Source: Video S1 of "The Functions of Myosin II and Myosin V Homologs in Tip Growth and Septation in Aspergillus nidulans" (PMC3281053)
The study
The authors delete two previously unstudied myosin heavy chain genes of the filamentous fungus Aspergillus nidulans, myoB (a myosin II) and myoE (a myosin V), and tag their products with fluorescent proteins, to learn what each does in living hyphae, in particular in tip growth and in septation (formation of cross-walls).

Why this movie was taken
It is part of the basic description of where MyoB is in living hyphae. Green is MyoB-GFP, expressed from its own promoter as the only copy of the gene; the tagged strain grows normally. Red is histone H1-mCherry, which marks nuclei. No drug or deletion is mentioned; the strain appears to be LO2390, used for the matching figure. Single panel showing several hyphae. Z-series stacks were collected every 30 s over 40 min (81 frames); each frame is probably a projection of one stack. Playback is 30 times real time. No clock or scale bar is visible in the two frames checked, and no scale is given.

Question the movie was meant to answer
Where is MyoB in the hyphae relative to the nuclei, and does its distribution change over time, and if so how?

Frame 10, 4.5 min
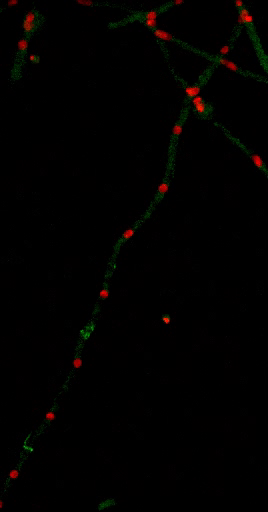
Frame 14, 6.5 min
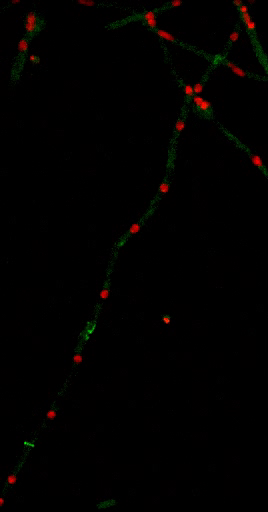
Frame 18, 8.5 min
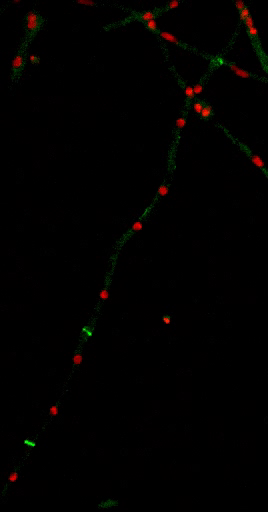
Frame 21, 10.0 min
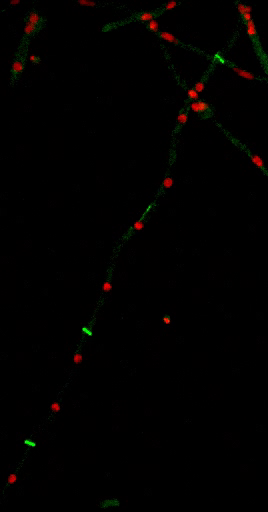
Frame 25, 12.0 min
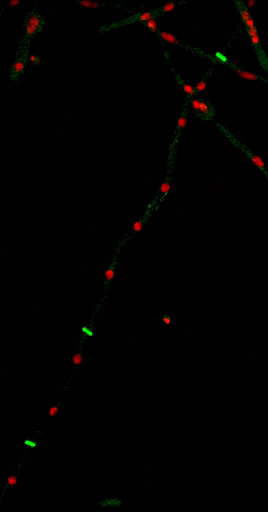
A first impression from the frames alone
A MyoB assembly appears to travel toward the swollen cell across more than one inter-nuclear gap before a ring is fixed. Frames: a faint spot at 4.5 min becomes strands that shift up the hypha, lie below a nucleus at 6.5 min and above it by 8.0, gather and scatter in the next gap at 11-12 min, then fade as signal appears one gap further up at 12.5 min. A ring locks there by about 16 min. The shift is mostly in one direction and is not matched by a similar net movement of the nuclei. Inference: a septal tangle may be carried along cortical actin cables and search for a site, or successive sites may be tried and abandoned. Established: an aborted tangle that relocates has been described in Neurospora (PMC4011870). The passage past nuclei and the repeated failures are not explained by the background.

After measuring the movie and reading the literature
Myosin strands try one site, then another
In one fungal thread, before one of the four cross-wall rings seen, myosin strands gathered between two nuclei, came apart and a ring then formed in the next gap, as the authors already reported; no steady one-way travel could be shown.

Three limits come first. Whether molecules of an abandoned tangle end up in the final ring cannot be tested here, since that needs photoconversion. Directed travel came out borderline or within chance. And the event precedes only 1 of the 4 rings, in 1 hypha; no other movie can test it.

Before a hypha of Aspergillus nidulans builds a cross-wall, myosin II (MyoB) appears as strands that condense into a ring. The first reader saw an assembly that seemed to travel up a hypha, past nuclei and across gaps, before a ring was fixed.

The core is real. In a kymograph of the straightened hypha, with strict thresholds giving one false spot in 36 quiet frames, a clear tangle builds between two nuclei, peaks at 10.5 min and is gone by 13 min. Signal in the next gap up rises as it goes, and a ring is fixed there by about 16 min. The rings stay put, so this is not stage drift. Earlier, at 4.5-6.5 min, a fainter spot drifted about 6 um within the gap below; it is weaker evidence of a second failed site. The other three rings formed where their signal first gathered.

Travel is less secure. The first passage past a nucleus was not seen: the signal is next found 10 um further on, with signal still behind. Spots step up 11 times and down 9, so there is no one-way movement. I see spots going down past nuclei toward the second and third rings, but a selection-free run test gives p=0.083 for either direction, and the net run test finds nothing. Weak signal also lay in the third gap before the lower tangle peaked, and the ring became about three times brighter than the tangle. These facts favour some fresh local assembly.

My reading is that one tangle failed to stabilise and dispersed, and the ring formed next door from moving strands plus new material. Actin cables as the track, and the cause of failure, are untested.

The source paper already says this: strings begin to coalesce between two nuclei and then move between two others, and Figure 2A shows this hypha at 11:00, 12:30 and 14:30. Figure 3 and Figure S2 add nothing on relocation. In Neurospora, cables of an aborted tangle migrate to a new site. What is left is a faint earlier spot and an unproven hint of two-way movement.

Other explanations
1. Independent local assembly and disassembly from a common pool, no transport. For: gaps A, B and C all hold spots in frame 16; weak gap C signal precedes the gap B peak; ring far brighter than tangle; directed runs only p=0.083. Against: frame 25 strands between gaps B and C, spots stepping past the upper nucleus in frames 22-24. About 0.25.
2. One coherent assembly carried upward across gaps A, B and C (first reader). For: upward drift inside gaps A and B. Against: unfollowed 10 um jump with signal left behind, steps 11 up and 9 down. About 0.07.
3. Passive flow with nuclei. For: a nucleus beside gap A also shifted up, 291 to 315 in frames 8-20. Against: in frames 22-24 spots go up in gap B (334 to 340) and down above gap C (439 to 420). About 0.02.
4. Drift, noise or splice. Against: fixed rings, 1 strict false spot in 36 late frames, smooth frame differences. A looser threshold does give scattered late spots. About 0.01.

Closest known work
Nearest: PMC3281053 (opened, source): the same event in the same hypha, stated and plotted. Left over: a faint earlier spot in gap A, and spots moving both ways, neither secure.
PMC4011870 (opened), Neurospora: a tangle begins to coalesce, disperses, and remaining actin cables migrate to a new site where a ring forms (Fig 4B); MYO-2-GFP filaments travel from a formed septum to the next site (Fig 5). Same: abandonment, relocation, movement along the hypha. Differs: species, actin marker for the aborted case, no nuclei in the passages read.
PMC4860496 (opened), A. nidulans tropomyosin: actin rings at septation sites, no relocation in the passages read.

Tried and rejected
One-way bias: net run test within chance in both directions; steps 11 up, 9 down. Two-way directed runs: 4 linked frames each way, p about 0.04 per direction, 0.083 for either, 0.055 by frame shuffling; borderline, so no longer claimed as shown. Tracking past the nucleus at frames 14-15: not possible. Mass transfer from tangle to ring: amounts do not match and are uncalibrated. Late departures from rings with a looser threshold: scattered single spots, no run. Repeat at other rings: rings 1, 2 and 4 show no abandoned tangle.

